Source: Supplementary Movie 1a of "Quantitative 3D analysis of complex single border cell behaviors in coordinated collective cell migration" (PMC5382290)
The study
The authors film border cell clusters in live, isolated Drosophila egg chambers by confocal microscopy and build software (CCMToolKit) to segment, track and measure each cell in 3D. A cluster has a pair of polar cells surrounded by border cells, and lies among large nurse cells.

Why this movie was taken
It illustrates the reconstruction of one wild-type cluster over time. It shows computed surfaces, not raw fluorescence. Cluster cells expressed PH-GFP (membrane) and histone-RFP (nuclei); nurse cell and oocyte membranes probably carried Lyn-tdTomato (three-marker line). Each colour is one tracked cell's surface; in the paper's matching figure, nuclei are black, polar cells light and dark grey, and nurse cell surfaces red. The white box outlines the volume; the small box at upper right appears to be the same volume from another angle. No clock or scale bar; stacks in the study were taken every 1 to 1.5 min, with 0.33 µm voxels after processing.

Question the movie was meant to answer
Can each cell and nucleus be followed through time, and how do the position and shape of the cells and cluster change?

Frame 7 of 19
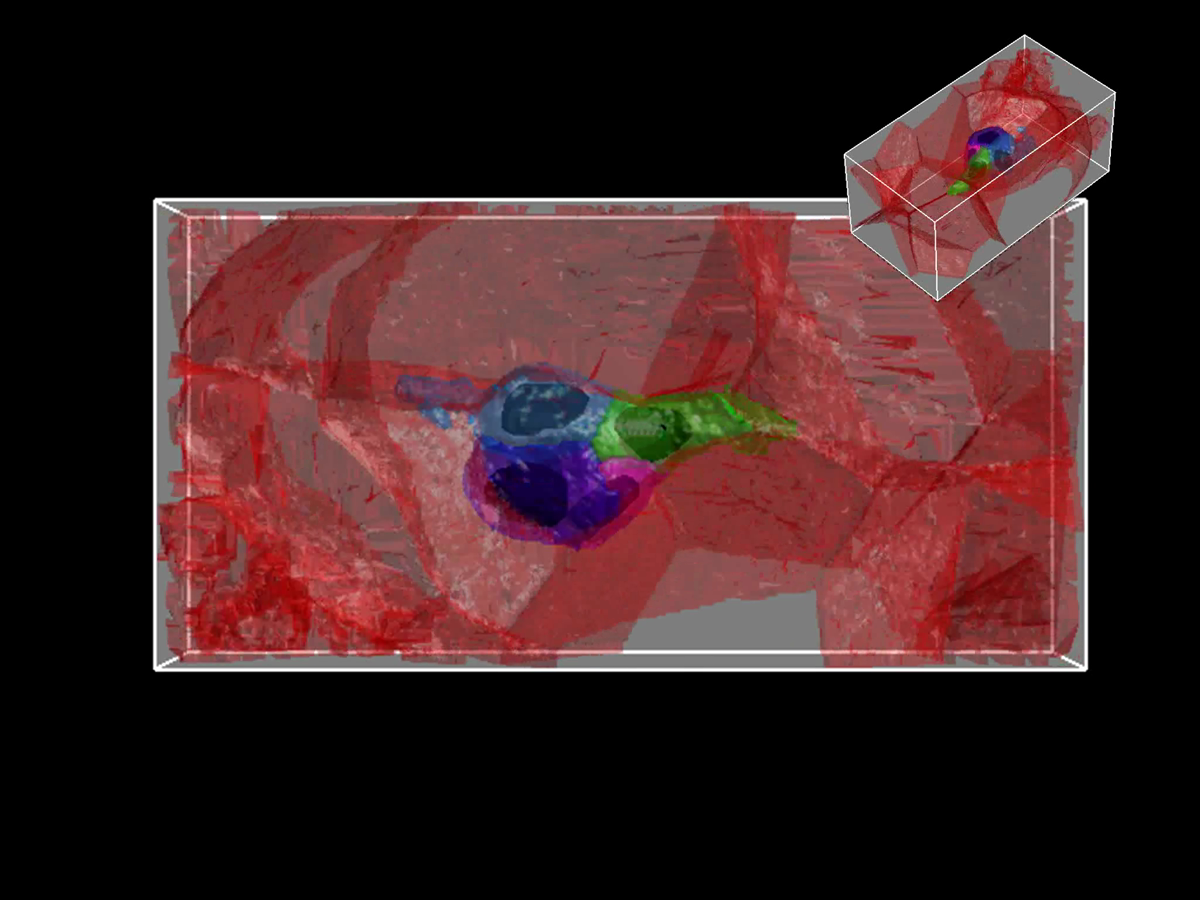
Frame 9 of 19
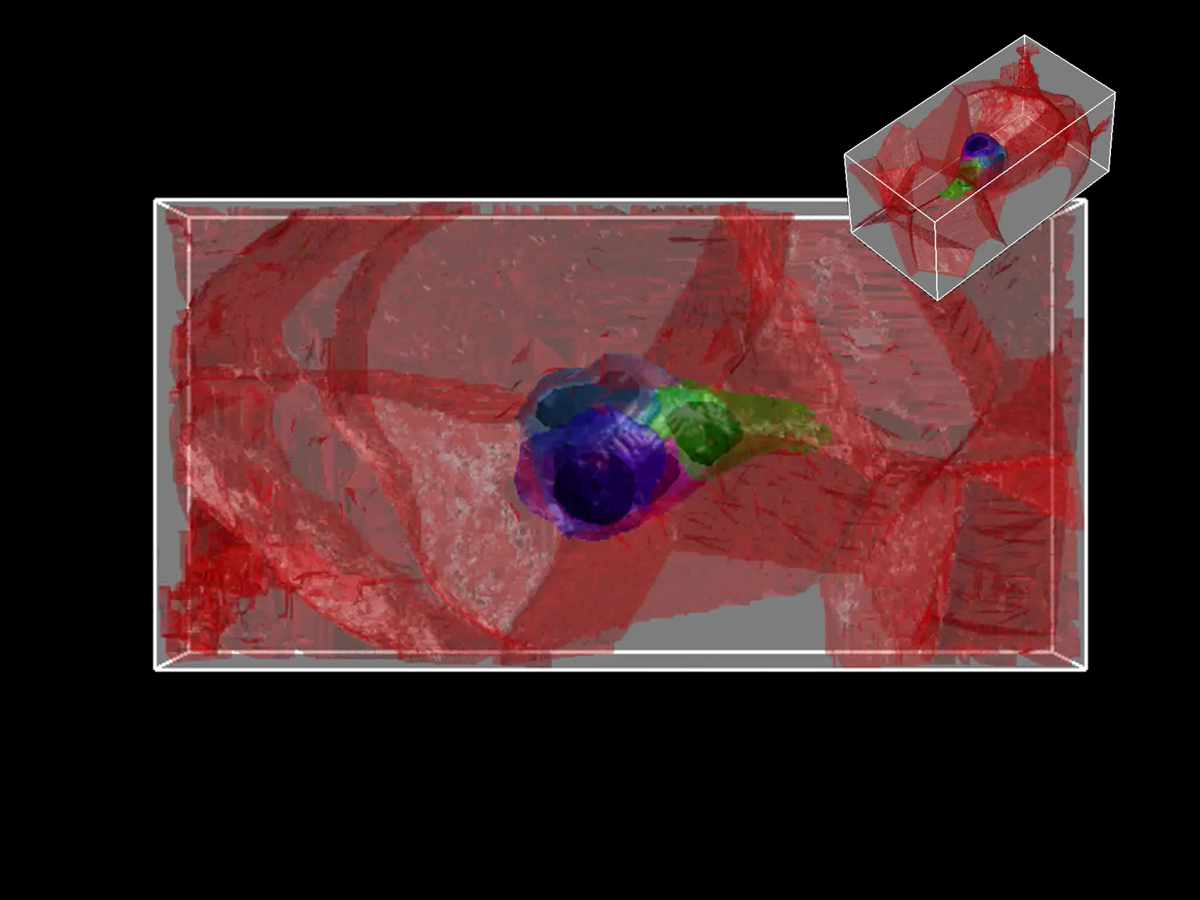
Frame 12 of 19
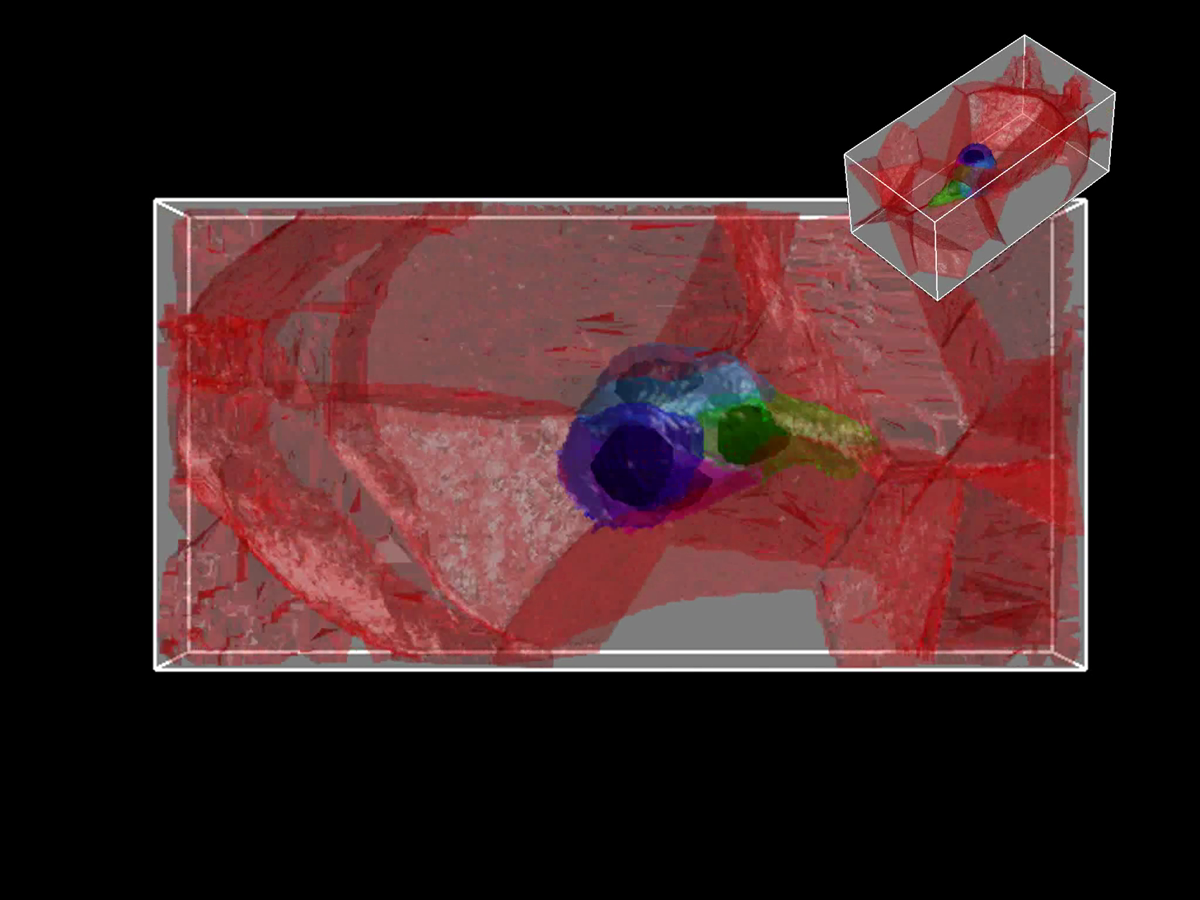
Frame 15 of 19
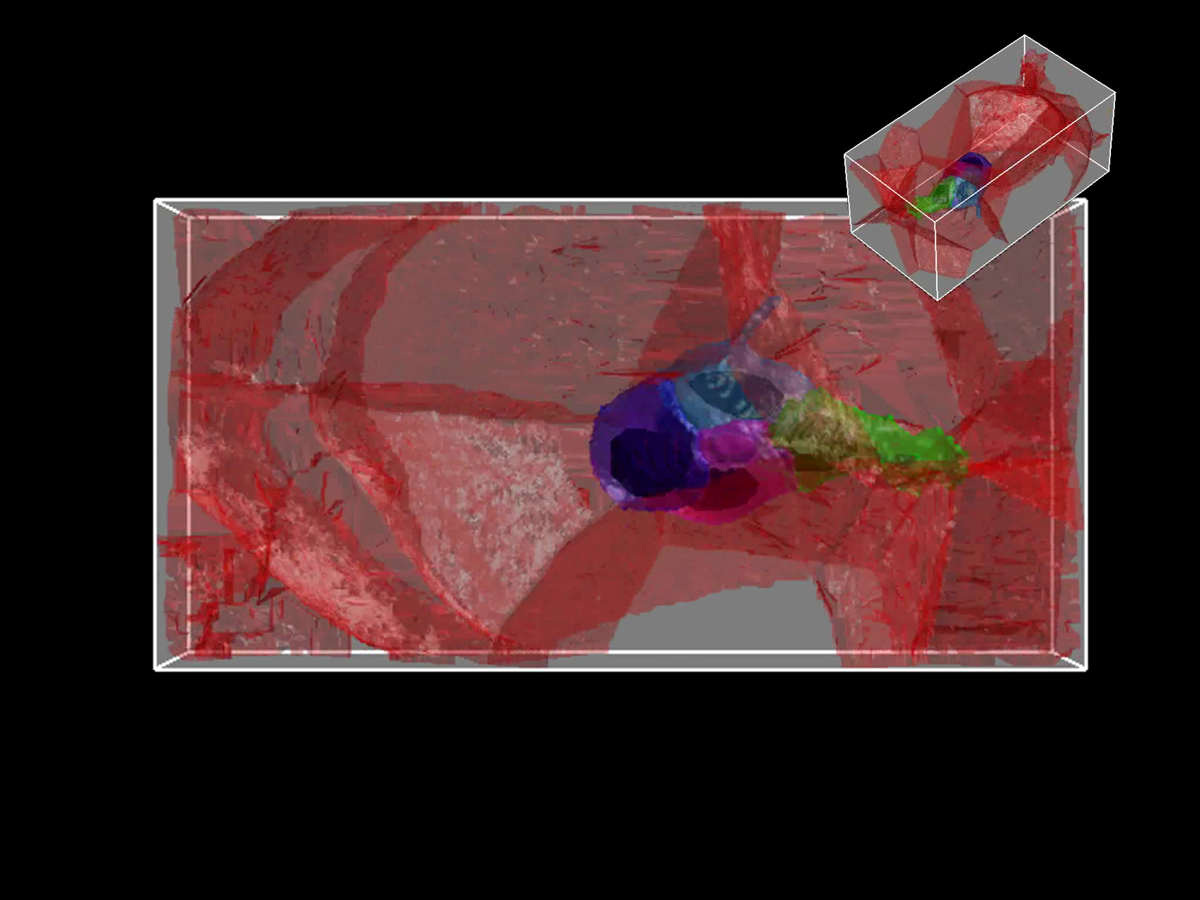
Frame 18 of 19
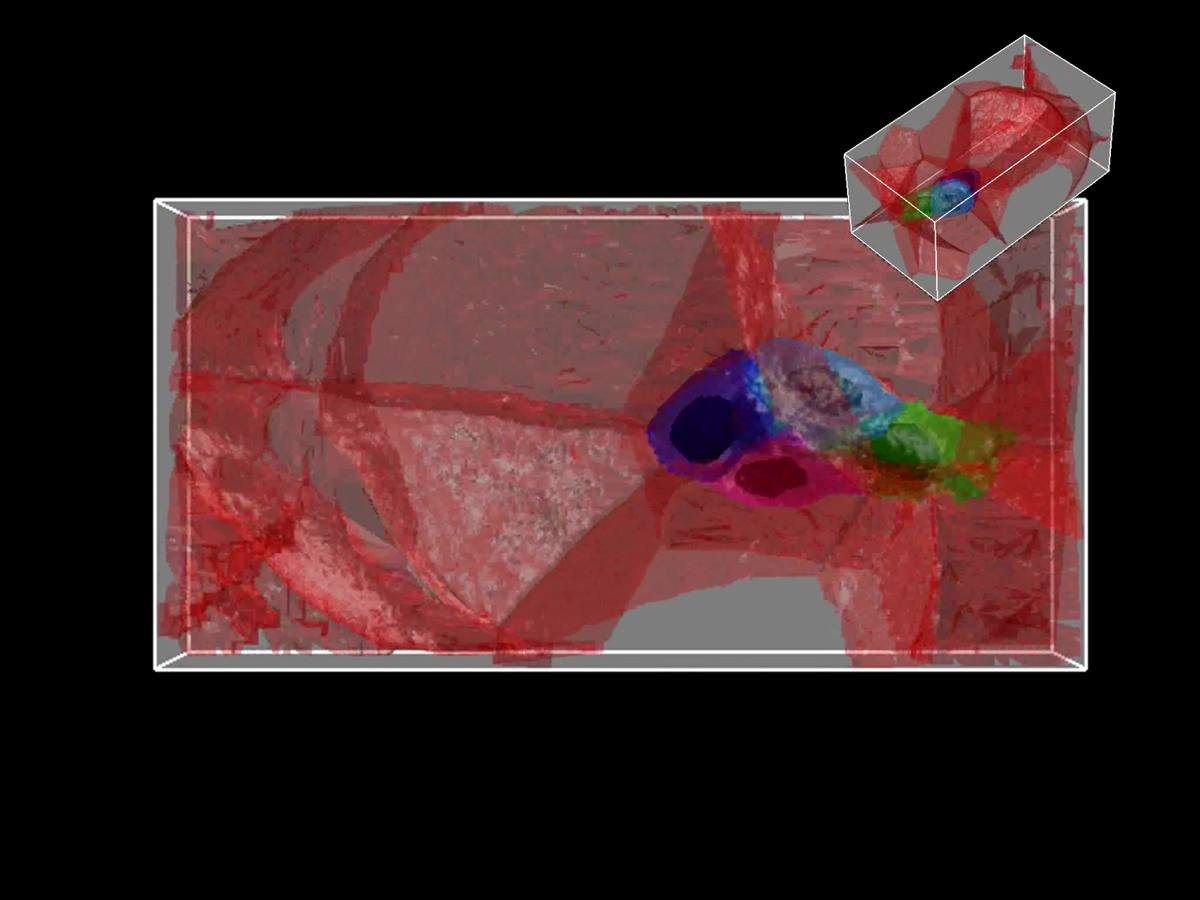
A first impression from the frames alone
The upper follower's nucleus moves in jumps, several preceded by a stall or slight slip back. Seen: the nucleus does not advance smoothly. Judged by eye, its clearest jumps arrive at frames 7, 9, 12, 16 and 19, with another gain at 13. Little or slightly backward movement comes before the jumps at 9, 12 and 16. The leader's nucleus moves more evenly. Inference: load may build while the cell is held and then be released by pulsed myosin contraction, adhesion failure or passage of the nucleus through a narrow gap. The roughly 3 to 4 frame spacing of the later jumps hints at a rhythm, but there are too few events to call it periodic. A per-cell pulse would be hidden in tracks of the cluster centroid.

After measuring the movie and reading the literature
Side cell's nucleus advances in uneven jumps
In one migrating fly border cell cluster, the nucleus of one side cell made at least three forward jumps of about 4 to 5.5 micrometres between frames while the lead cell moved more evenly, which matches the short single-cell speed bursts the authors already describe; a regular rhythm or a stall before each jump is not shown.

Border cells travel as a small cluster between nurse cells. The first reader saw the upper follower's nucleus jump after stalls, perhaps rhythmically, while the leader moved evenly. Two parts failed: stalls before jumps are not more common than chance, and no rhythm is shown. The proposed cause is untested, because these are computed surfaces with no myosin, adhesion or gap signal.

The jumps themselves are real. Movie 1a is hard to read, since a polar nucleus overlies the follower's nucleus late on. Movie 1b shows the same nuclei alone, so I tracked them there. Four of 18 forward steps of the light-blue nucleus are large and reliable: 5.1, 4.1, 5.5 and 5.5 µm on reaching frames 9, 12, 13 and 16. Three of the reader's five clear jumps are correct; 7 and 19 are ordinary. The slip at 17 and jump at 18 coincide with a swollen, lobed nucleus and should be discounted.

This nucleus is less even than the leader's: SD 2.05 against 0.98 µm, centroid error about 0.2 µm. As the most uneven of four, label permutation gives p = 0.007, but only 0.047 without frame 17, and it does not differ clearly from dark blue (p = 0.10-0.22). In rough 3D the contrast shrinks (CV 0.52 against 0.31).

Part of the motion is shared. All four border nuclei stop at 11 and surge at 16, from cluster motion or residual drift, which I could not separate. Relative to the other cells, light blue still gains at 9, 12 and 13, so one cell is changing place within the cluster in bursts.

Stalls precede 3 of 4 bursts (p = 0.10), or 2 of 3 without frame 17 (p = 0.20). In Movie 7, a second cluster, bursts recur in 2 of 3 nuclei but only 1 of 9 follows a stall. Lag-3 autocorrelation has corrected p of 0.05 overall and 0.13 for the stated frames, in a hand-picked cell, and Movie 7 shows no rhythm.

The source paper reports the surviving part: short single-cell bursts near 10 µm per minute, not seen in all cells at once, plotted for every nucleus and cell of another cluster (Fig. 2d), and fast cells in Supplementary Movie 1 itself. Figs 1-6 and Supplementary Fig. 5 were viewed; none plots this cluster's speeds. Nuclear recoil is known in tumour cells (PMC6627020). Border-cell myosin puncta last about 70 s (PMC8547955), too brief for frames 1-1.5 min apart.

Verdict: a partly accurate description of published behaviour.

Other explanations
1. Segmentation or projection artefact. For: extra lobe at 17, so slip at 17 and jump at 18 fall together; polar nucleus overlay in Movie 1a; smaller contrast in 3D. Against: area and bounding-box centres agree to 0.22 µm rms; jumps at 9, 12, 13, 16 are about 12-17 voxels. About 10% as the whole effect; likely for 17-18.
2. Residual drift. For: stall at 11 and surge at 16 shared by all. Against: drift was corrected in Methods; gains at 9, 12 and 13 remain in relative tracks. My background registration was unreliable, so drift is not excluded for shared steps. About 5% as the whole effect.
3. Chance variation among cells, picked as the most uneven. For: p = 0.047 after dropping frame 17, dark blue not different. Against: p = 0.007 with all frames, leader difference. About 10% for the contrast between cells; does not remove the jumps.
4. Load and release by myosin, adhesion failure or a narrow gap. Untested: none is visible in computed surfaces. Its one testable sign, a stall before a burst, is not significant here (3 of 4, p 0.10; 2 of 3, p 0.20) and fails in Movie 7 (1 of 9). About 10% as a contributing cause.
5. A 3-4 frame rhythm. Not supported; about 5%.

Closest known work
PMC5382290 (source, opened): nearest. Same system, movie series and phenomenon (single-cell speed bursts of cells and nuclei). Left as new: only the stall and spacing questions, both unsupported here.
PMC6627020 (opened): tumour cell nuclei in pores stall, then surge up to sixfold on recoil; the authors ask whether it happens in development. Recoil was not tested here.
PMC8547955 (opened): myosin puncta on control border cell clusters last 70.2 s on average; no link to nuclear steps.
PMC13128136 (opened): border cell cluster model with migration pauses and transient cluster speed peaks; not single nuclei.

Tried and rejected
- Stall before burst: shuffle test with working synthetic control; p 0.10, or 0.20 without frame 17; 1 of 9 in Movie 7. Lag-1 step correlation -0.21 in light blue and also in magenta.
- Rhythm: not supported in either cluster. Relative light-blue track lag-3 is 0.35, not tested.
- Jump at 18, kept in my first draft, dropped because it depends on faulty frame 17.
- Drift by background registration: regions disagree, though a 20 px synthetic shift was recovered; first attempt errored.
- Polar nuclei as reference: one mis-segmented frame and occlusion.
- Automatic time-point detection in Movie 6 found only 2 changes; abandoned.
- Searches 27, 28, 29, 33, 34 gave no border-cell paper on nuclear stepping other than the source.
- Not possible here: raw fluorescence, true 3D centroids, myosin or adhesion signal, intervals under 1 min.

